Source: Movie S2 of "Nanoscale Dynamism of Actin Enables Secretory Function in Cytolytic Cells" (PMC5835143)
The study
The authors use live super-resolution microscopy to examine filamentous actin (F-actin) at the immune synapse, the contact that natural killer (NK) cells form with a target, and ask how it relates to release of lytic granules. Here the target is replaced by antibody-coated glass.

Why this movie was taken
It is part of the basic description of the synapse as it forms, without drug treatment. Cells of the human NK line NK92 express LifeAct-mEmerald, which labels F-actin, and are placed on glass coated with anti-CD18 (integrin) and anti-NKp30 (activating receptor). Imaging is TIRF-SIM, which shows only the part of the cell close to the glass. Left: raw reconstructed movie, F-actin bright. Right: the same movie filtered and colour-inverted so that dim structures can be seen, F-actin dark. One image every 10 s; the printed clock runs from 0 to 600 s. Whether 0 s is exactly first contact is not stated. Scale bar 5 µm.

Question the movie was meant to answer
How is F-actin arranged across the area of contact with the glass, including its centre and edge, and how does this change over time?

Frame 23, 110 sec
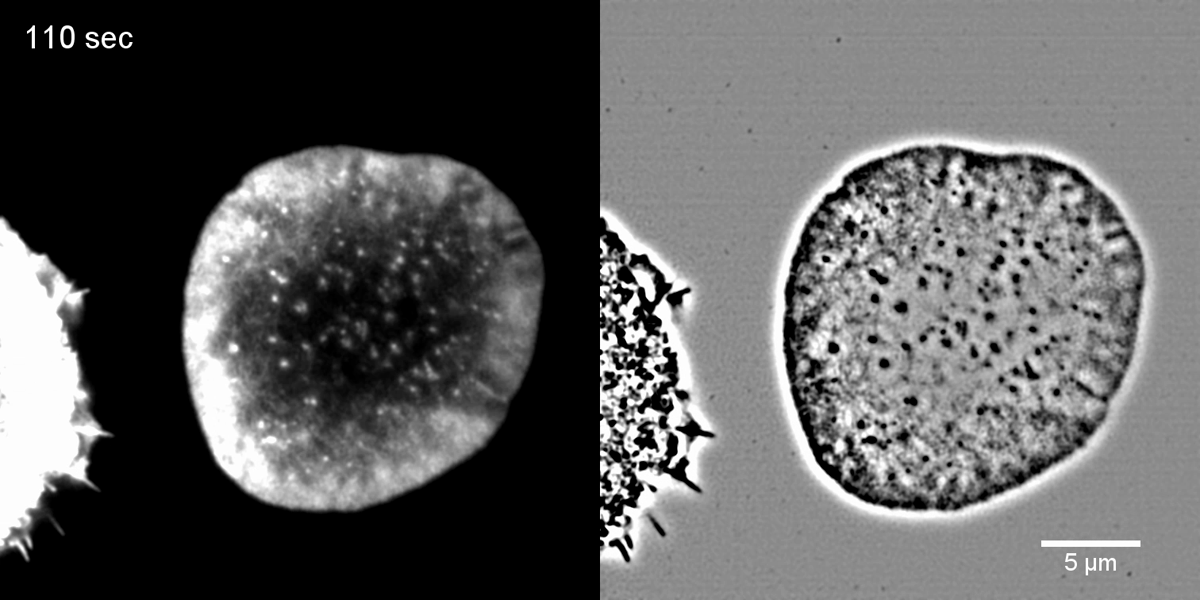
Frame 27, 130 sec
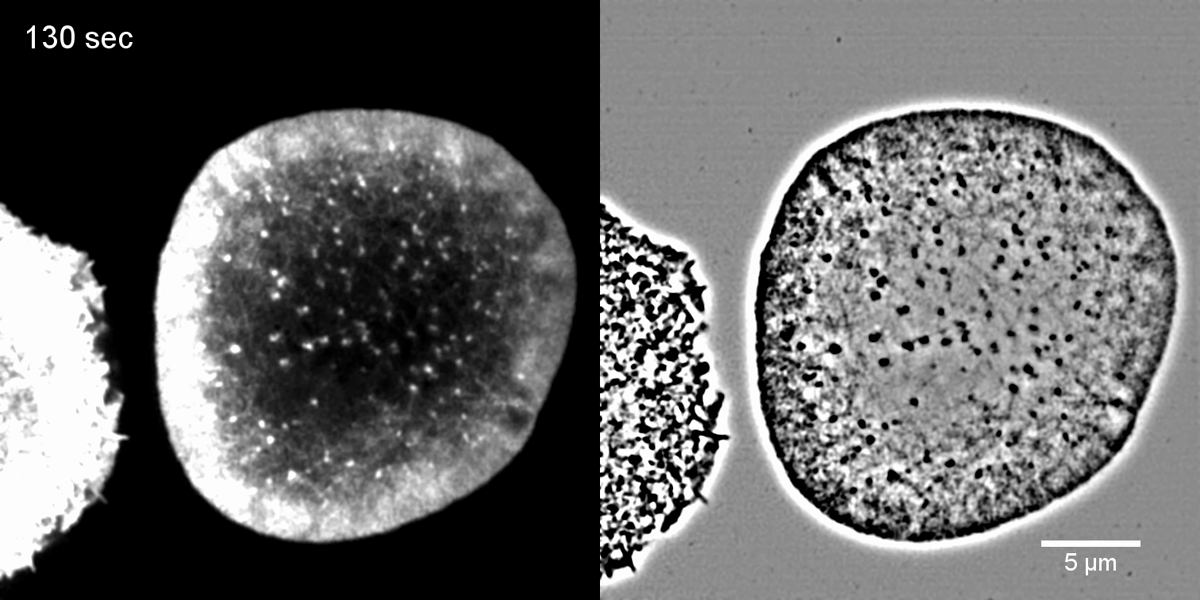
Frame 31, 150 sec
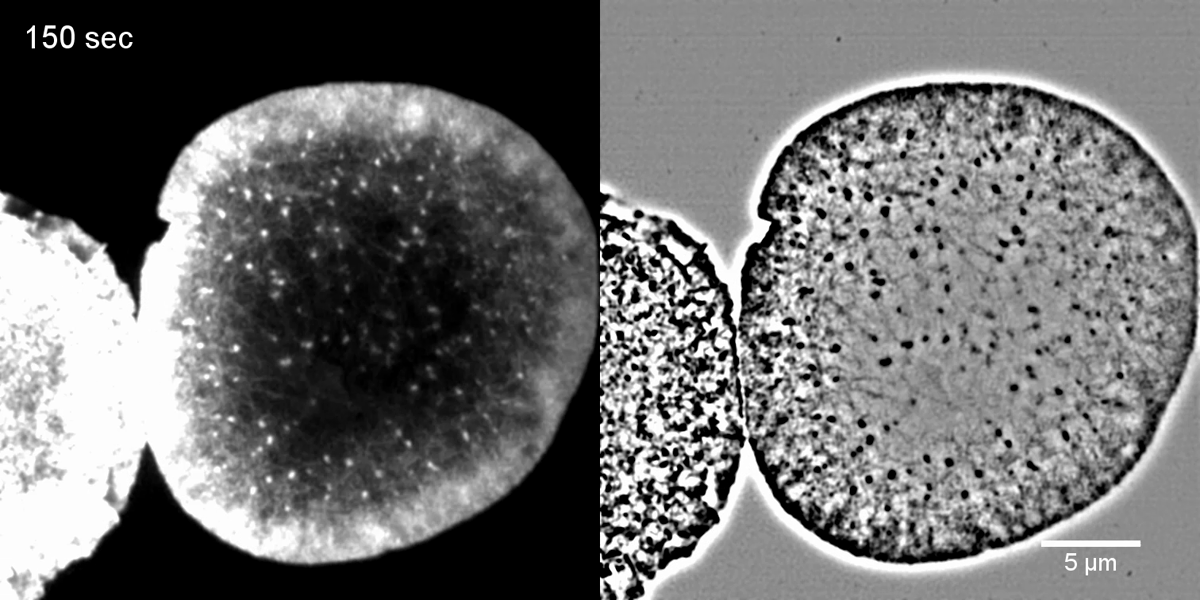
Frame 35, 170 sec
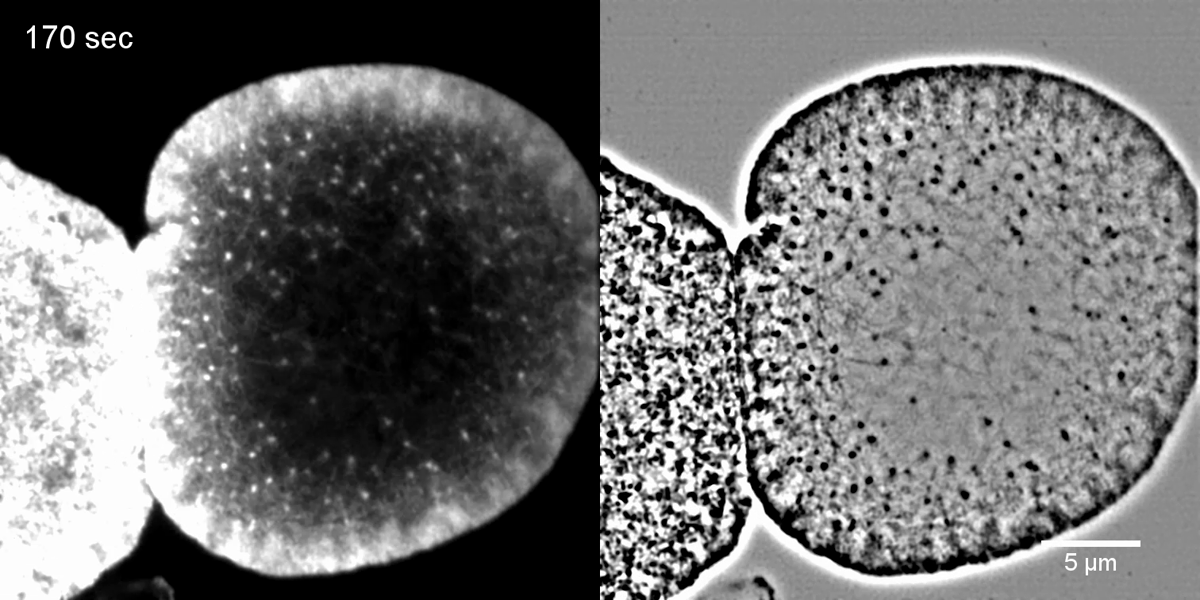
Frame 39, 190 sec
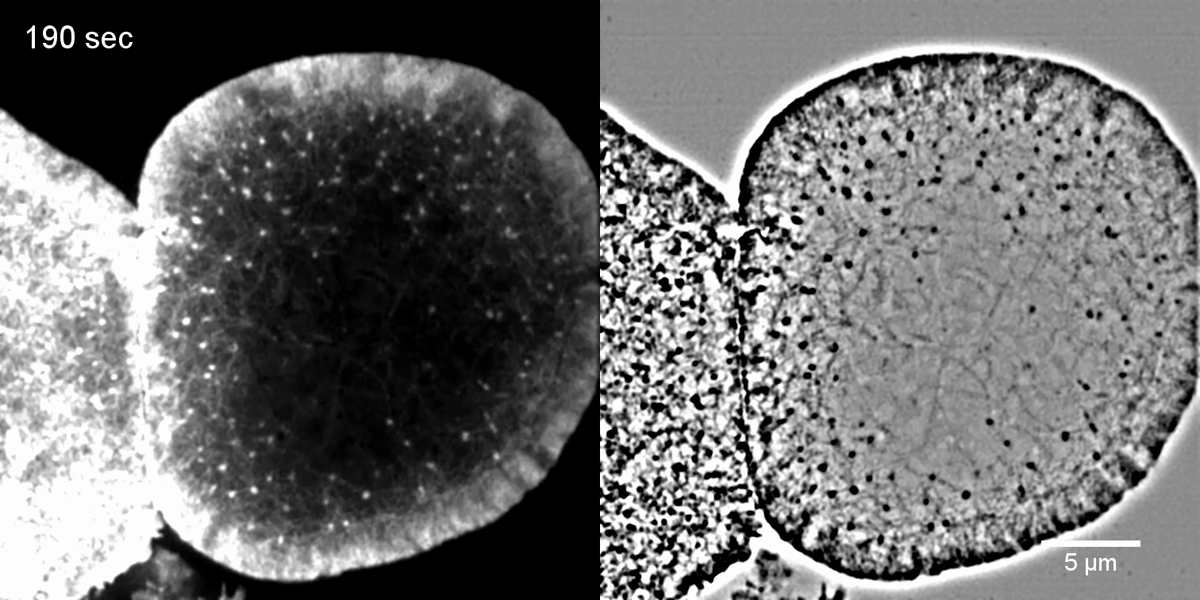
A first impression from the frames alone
One actin focus seems to occupy the same spot for almost the whole recording. Seen: in the fixed close-up, a punctum appears at essentially the same position in nearly every sampled frame from about 110 s to 580 s. It persists through spreading, loss of the broad rim, mesh thickening and regional fading. It is not visible there before the cell arrives. The notes report foci persisting over tens of seconds; a lifetime near 8 min would be a separate class. Inference: a stable receptor or integrin contact, a podosome-like core, or repeated assembly on a fixed clump of antibody on the glass. Known: branched-actin foci usually turn over in seconds to a minute or so, so long survival at one site implies continuous renewal or a fixed template.

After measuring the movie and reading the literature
A few actin dots outlast most others
In one spreading natural killer cell, 2 of 786 tracked actin spots stayed almost in place for about eight minutes while most vanished within a minute; the source paper already reports a small minority of spots that persist for many minutes.

The observation holds for one cell. The movie has 61 distinct time points, each stored twice. A spot of F-actin between the cell centre and the bright neighbour is detected in 50 of 50 time points from 110 to 600 s. It usually moves one pixel (51 nm) or less and ends about 140 nm from its start. Its contrast never collapses once the spreading rim has passed, and the site is dark until the cell arrives. A strip of every frame shows one continuous structure, at times with fibres joining it.

It is not alone. Of 786 tracked foci, 32 lasted at least 180 s, 14 at least 240 s and 2 at least 480 s; mean 43 s, median 20 s. Displacing the detections at random left no track of 60 s. Older foci are less likely to vanish, but the tail shrinks with a stricter threshold (3 of 283 at 180 s), so a separate class is suggested, not proved. Long-lived tracks recur in mmc7 (12 of 1009 span 175 s or more) and after washout in mmc8 (22 of 4190 last 180 s or more, but 1 of 1034 at the stricter threshold). No other movie opened could test 490 s.

What causes persistence is untested. Renewal needs FRAP, and contact or podosome identity needs a second label. A fixed template on the glass is not supported: 1 of 25 long-lived foci lies on a dot visible before the cell, against 0.83 expected, and net shifts differ. Invisible antibody clumps remain possible. Arp2/3 dependence of the long-lived minority was not confirmed by my own measure: under CK666, 11 of 2781 tracks still lasted 180 s, although none of 689 did at the stricter threshold.

The source paper already gives the result: mean lifetime 42 s, with 3.06% of foci persisting many minutes, beyond its recordings (over 3 min). It calls the foci nodes of crossing fibres with limited mobility and reports that Arp2/3 inhibition removes them. My 43 s and 4.1% are close, though my mean varies between movies (27 s in mmc7, 13-19 s in mmc8), so the match in the mean is partly fortuitous. Figure 1F shows this cell without marking the spot; Figures 3 and S4 add no lifetimes. T cell foci (PMC4355629) travel to the centre and differ; HeLa asters (PMC5316839) show that Arp2/3 dwells only about 20 s at such structures.

What is left is small: two foci in one spreading cell lasted 490-500 s, which lengthens the known minimum for a class the authors had counted.

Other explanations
(1) Reassembly on a pre-existing clump on the glass, about 0.1. For: near immobility; one long-lived focus lies 6 px from a dim dot seen before the cell arrived. Against: 1 of 25 foci lasting 180 s or more lies within 5 px of such a dot, versus 7 of 303 short-lived foci and 0.83 expected from shifted controls; the named focus is 19 px from the nearest. Net shifts differ (38-487 nm) and 14 of 14 long foci were detected 20-220 s after the site was covered, though the bright rim delays detection. Unlabelled antibody clumps would be invisible, so not excluded. (2) Receptor or integrin contact or podosome-like core: compatible with the best explanation, untestable with one label; about 0.2 as a molecular description. (3) Unrelated foci passing through, under 0.02: against, 50 of 50 detections, mostly one-pixel steps, and no displaced-control track of 60 s. (4) Camera, SIM or debris artefact, under 0.03: against, site dark before the cell, varying intensity, slight shift, fibres attached. Stage drift could not be measured reliably. (5) The curved survival plot partly reflects dim foci flickering across the threshold: likely contributes, and so a separate class is not proved; it does not explain the gapless 490-500 s tracks.

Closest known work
PMC5835143 (source; opened at passages, Figs 1, 3, 4, S4): same cell line, label and coating; same long-lived minority; differs in stage (mature) and a roughly 3 min limit. Left as new: only that 2 of 786 foci in one spreading cell lasted 490-500 s, through the change from rim to mesh. PMC4355629 (opened at passages): T cell WASP-dependent foci at TCR microclusters; they travel to the centre, unlike these. PMC5316839 (opened at passages): Arp2/3-dependent vortices, stars and asters in HeLa cells; Arp2/3 dwells about 20 s at asters; different cell. PMC4458878 (platelet actin nodules) and PMC4179490 (beta2 integrins in dendritic-cell podosomes): abstracts from search only, leads not tests.

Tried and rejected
Stage drift from cell-free background: one patch gave near-zero shift and glass dots were soon hidden by cells; fixed camera pattern could also give zero, so no drift-corrected claim is made. A single exponential fitted to raw survival understated the tail because many long tracks are cut by the movie's end; replaced by censored exit rates. Matching to pre-existing glass dots found no excess. CK666 as a negative control for long-lived foci did not separate: maxima counts fell only modestly and long tracks persisted at z 3.5 (11 of 2781), though none of 689 reached 180 s at z 5. An earlier draft said 10 of the 14 longest tracks reached the end; the track list shows 8 at 600 s plus one at 590 s. The first glass-dot script failed and was rerun.

